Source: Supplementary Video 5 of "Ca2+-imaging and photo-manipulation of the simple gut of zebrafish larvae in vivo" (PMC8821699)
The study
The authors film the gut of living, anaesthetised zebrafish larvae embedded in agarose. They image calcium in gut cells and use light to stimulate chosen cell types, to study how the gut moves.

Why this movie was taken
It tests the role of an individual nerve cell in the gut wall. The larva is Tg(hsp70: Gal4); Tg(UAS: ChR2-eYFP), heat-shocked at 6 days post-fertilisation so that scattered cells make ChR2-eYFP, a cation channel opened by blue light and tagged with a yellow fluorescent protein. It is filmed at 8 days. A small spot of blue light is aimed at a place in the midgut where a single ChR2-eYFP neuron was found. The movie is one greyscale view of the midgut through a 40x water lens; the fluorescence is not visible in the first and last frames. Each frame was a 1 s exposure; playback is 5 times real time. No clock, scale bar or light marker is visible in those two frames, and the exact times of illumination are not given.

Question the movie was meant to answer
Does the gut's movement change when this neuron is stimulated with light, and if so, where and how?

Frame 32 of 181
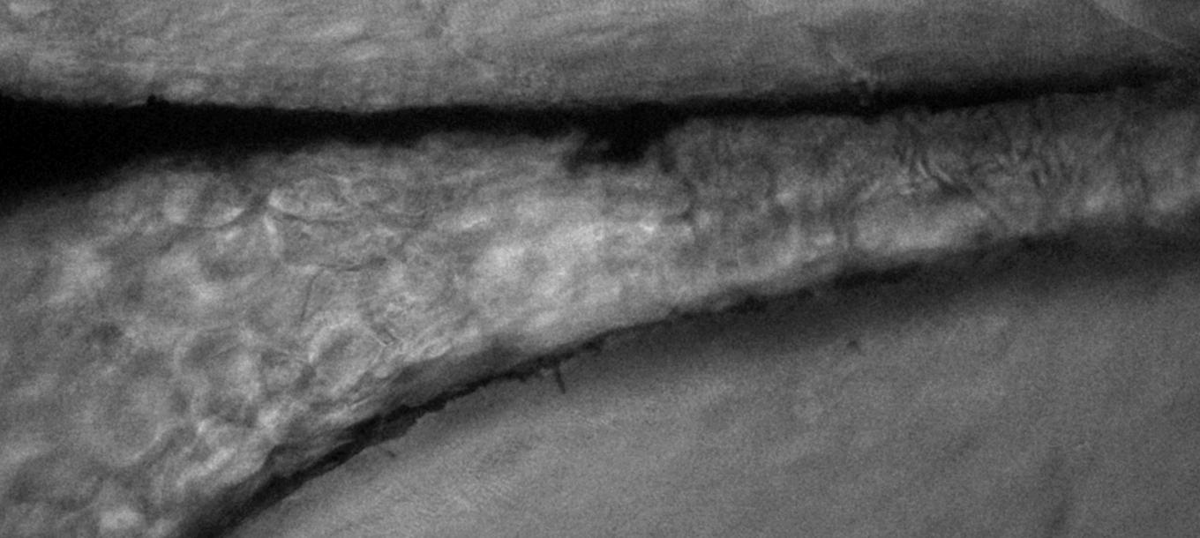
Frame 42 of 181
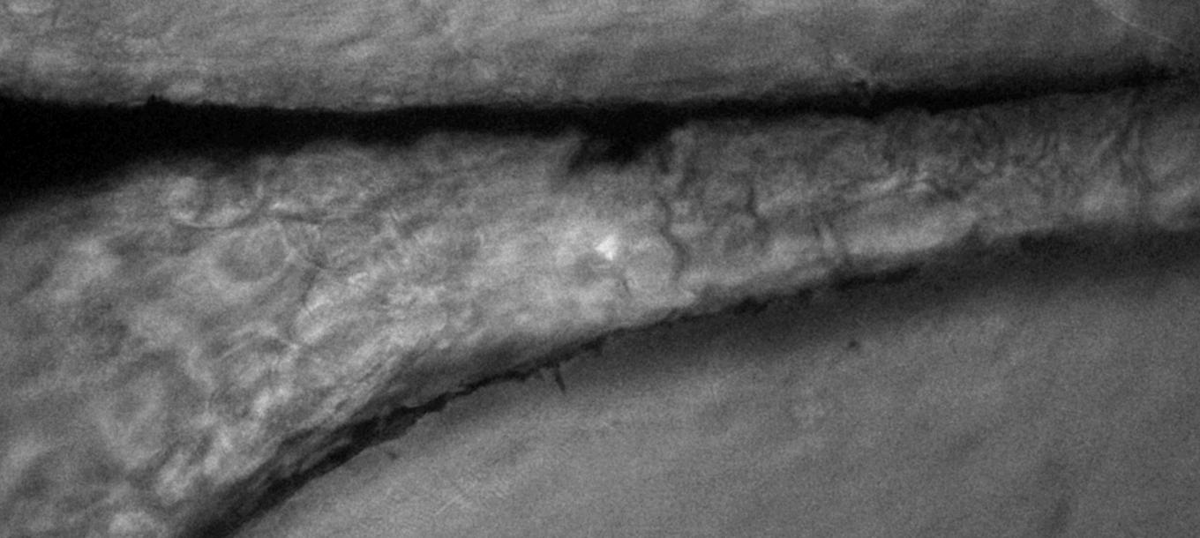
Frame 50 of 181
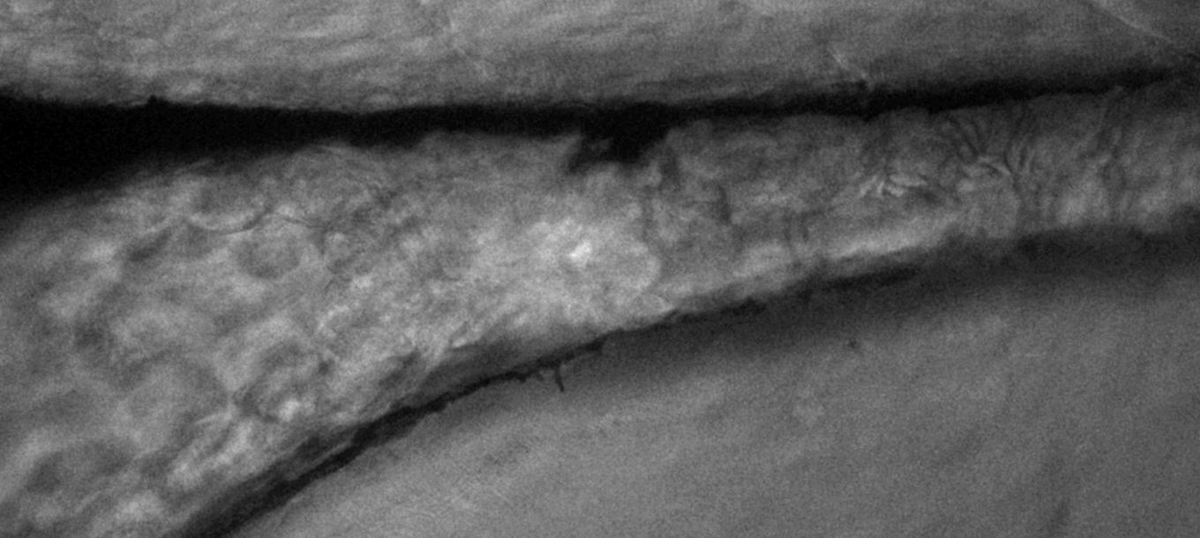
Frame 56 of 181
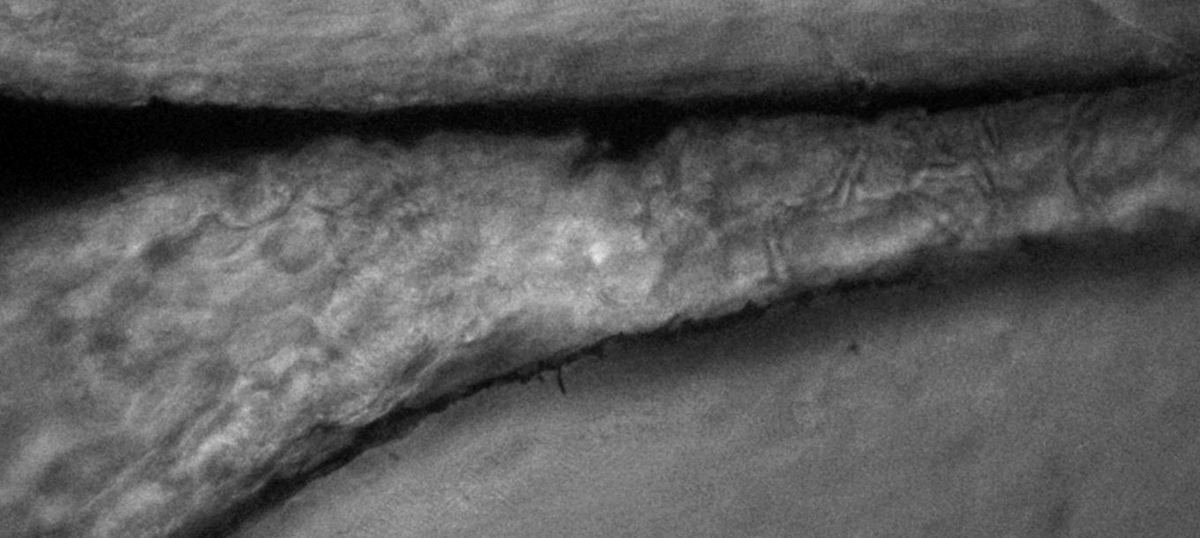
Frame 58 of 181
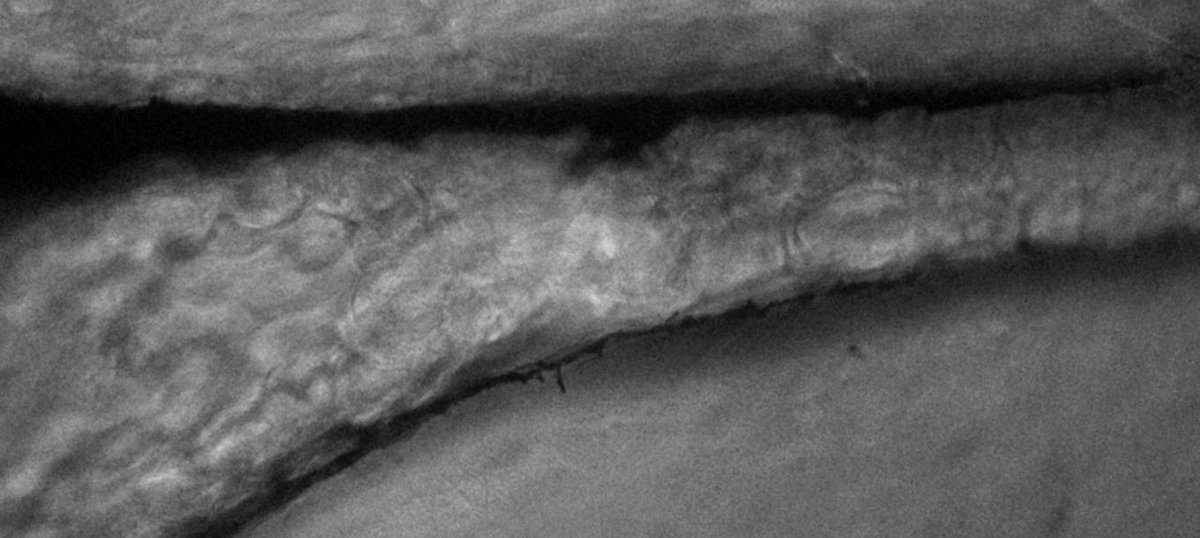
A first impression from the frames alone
Light on one site twice evokes a sustained, one-sided contraction orally of the cell. Seen: in both glow periods (32-61 and 121-150) the bright body slides toward the wide part, the oral-side stretch shortens by about a third and its ventral-looking edge draws in. The narrow-side wall is stretched slightly at first. No such shortening occurs between about frames 92 and 120. Established: excitatory enteric motor neurons in mammals project locally and orally. Inference: a single larval neuron may be enough to recruit longitudinal and circular muscle on one side only, a minimal ascending contraction. The glow is much wider than the bright body, so another ChR2 cell (neuron, muscle or ICC-like) out of focus could be the effector.

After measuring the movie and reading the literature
Light on one gut spot shortens its wall
In one zebrafish larva, each of two light pulses on a gut spot containing a light-sensitive nerve cell made the wall on the mouth side of that cell shorten by about a fifth, as the authors report, but the shortened wall lies mostly under the light itself, so its one-sidedness does not show which way the nerve cell signals.

What is missing comes first: no matched ChR2-negative sibling, cell ablation, moved spot or nerve block exists in these files, so the cause is untested. What is seen is that the gut wall shortens in 2 of 2 light pulses in one larva, which the authors already report.

The light is on in frames 32-61 and 121-150. Orally of the bright cell the wall shortens by 23% and then 17% over 180 px, while the stretch anally changes by only +2% overall, though parts of it shorten and stretch locally. None of 67 fully dark windows shortens by more than 4.7%. An artificial fixed glow added to moving frames creates no false shortening, and a known shortening is recovered in place. The first reader's 'about a third' is right only at the peak of the profile.

The nearest control, a GFP-only gut of another line and region, is not perfectly still: up to -9.6% in lit windows and -7.0% in dark ones. That is about half the effect here, so it weakens but does not remove the case for ChR2.

Two movements need separating. Shortening is held through the first pulse and then released; after the second it fades slowly. Sliding is different: the wall swings back anally while the light is still on, in both pulses, and slides and swings again in the dark at frames 150-169 with little strain. Sliding alone is poor evidence of a light response. Circular narrowing is visible as an edge lift but is not consistent when measured.

The paper reports one neuron in the spot, axons extending orally, and contraction 'at the oral side of the spot', plotted in Fig. 6h-k. Its text and Fig. 1 legend disagree on whether the cell type is descending or ascending.

The movie puts the contraction mostly under the light. The glow is centred near x=555, about 200 px wide, and stays put while the cell moves about 65 px. Shortening peaks at x=550-590 and ends near 620-640, where the cell starts, by the footprint's anal edge. That the glow equals the excitation area is an inference.

A neuron acting locally and orally remains the favoured effector, at about even odds, matching mammalian excitatory motor neurons. A faint ChR2-expressing muscle or other cell beneath the spot would look the same: lighting muscle in this paper contracts only the lit site. Recruitment of both muscle layers by one neuron is not shown. Moving the spot, or ablating the cell, would decide.

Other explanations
1. Direct activation of faint or out-of-focus ChR2 cells (muscle, ICC-like, mucosal) under the spot, about 33%. For: strain overlaps the lit area; the heat-shock line labels several cell types; lighting muscle contracts only the spot in the same paper. Against: authors report one neuron in the spot; no bright muscle bands as in Videos 3 and 4.
2. Light or heat acting without ChR2, about 10%. For: no ChR2-negative sibling of this line is shown; the GFP movie's lit maximum (-9.6%) slightly exceeds its dark maximum (-7.0%). Against: in the oral half of that spot lit windows stay within the dark range.
3. Coincidence with spontaneous motility, about 5%. For: slides and swings occur in the dark; the paper describes about 1 cycle per minute. Against: 0 of 67 dark windows beyond -4.7%.
4. Optical artefact, about 2%. Against: builds over about 20 frames; persists without the onset frame; synthetic glow gives 0%.

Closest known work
Nearest: PMC8821699 (opened, the source): same movie and same claim. Left as new: strain values, separation of shortening from sliding, and the overlap of shortened wall with the glow.
PMC3997013 (opened passages, rabbit colon): local distension evokes contraction orally; excitatory motor neurons project to overlying and more oral circular muscle. Same polarity; stretch, mammal, many neurons.
PMC10245550 (opened passages, chick hindgut): light on ChR2(D156C) muscle gives local contraction and waves; cites mouse ENS optogenetics (Hibberd 2018, not opened) and this paper. Muscle, not one neuron.
PMC11937701 (opened passages, mouse colon): neuronal and muscle calcium in contractions; no single-cell light stimulation in the passages read.
PMC8934436 (opened passages): calretinin-neuron ablation, mouse colon.
PMC8039938 (abstract only): optogenetic gastric muscle contraction.

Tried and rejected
Fixed-template tracking failed in lit and oral regions (jumps of about 50 px). Flow integrated over the whole movie accumulated errors in static controls, so tracks were restarted per window. Ventral narrowing could not be established by flow. Bright-body positions at frame 53 and after 137 are detector jumps and were discarded. A first, coarse reading of the GFP movie as about -1% was replaced by the sliding-window test, which gives up to -9.6%. Displacements in Videos 3, 6 and 7 are different experiments and were not used as tests. The idea that a fixed glow distorts the tracking was tested and rejected.

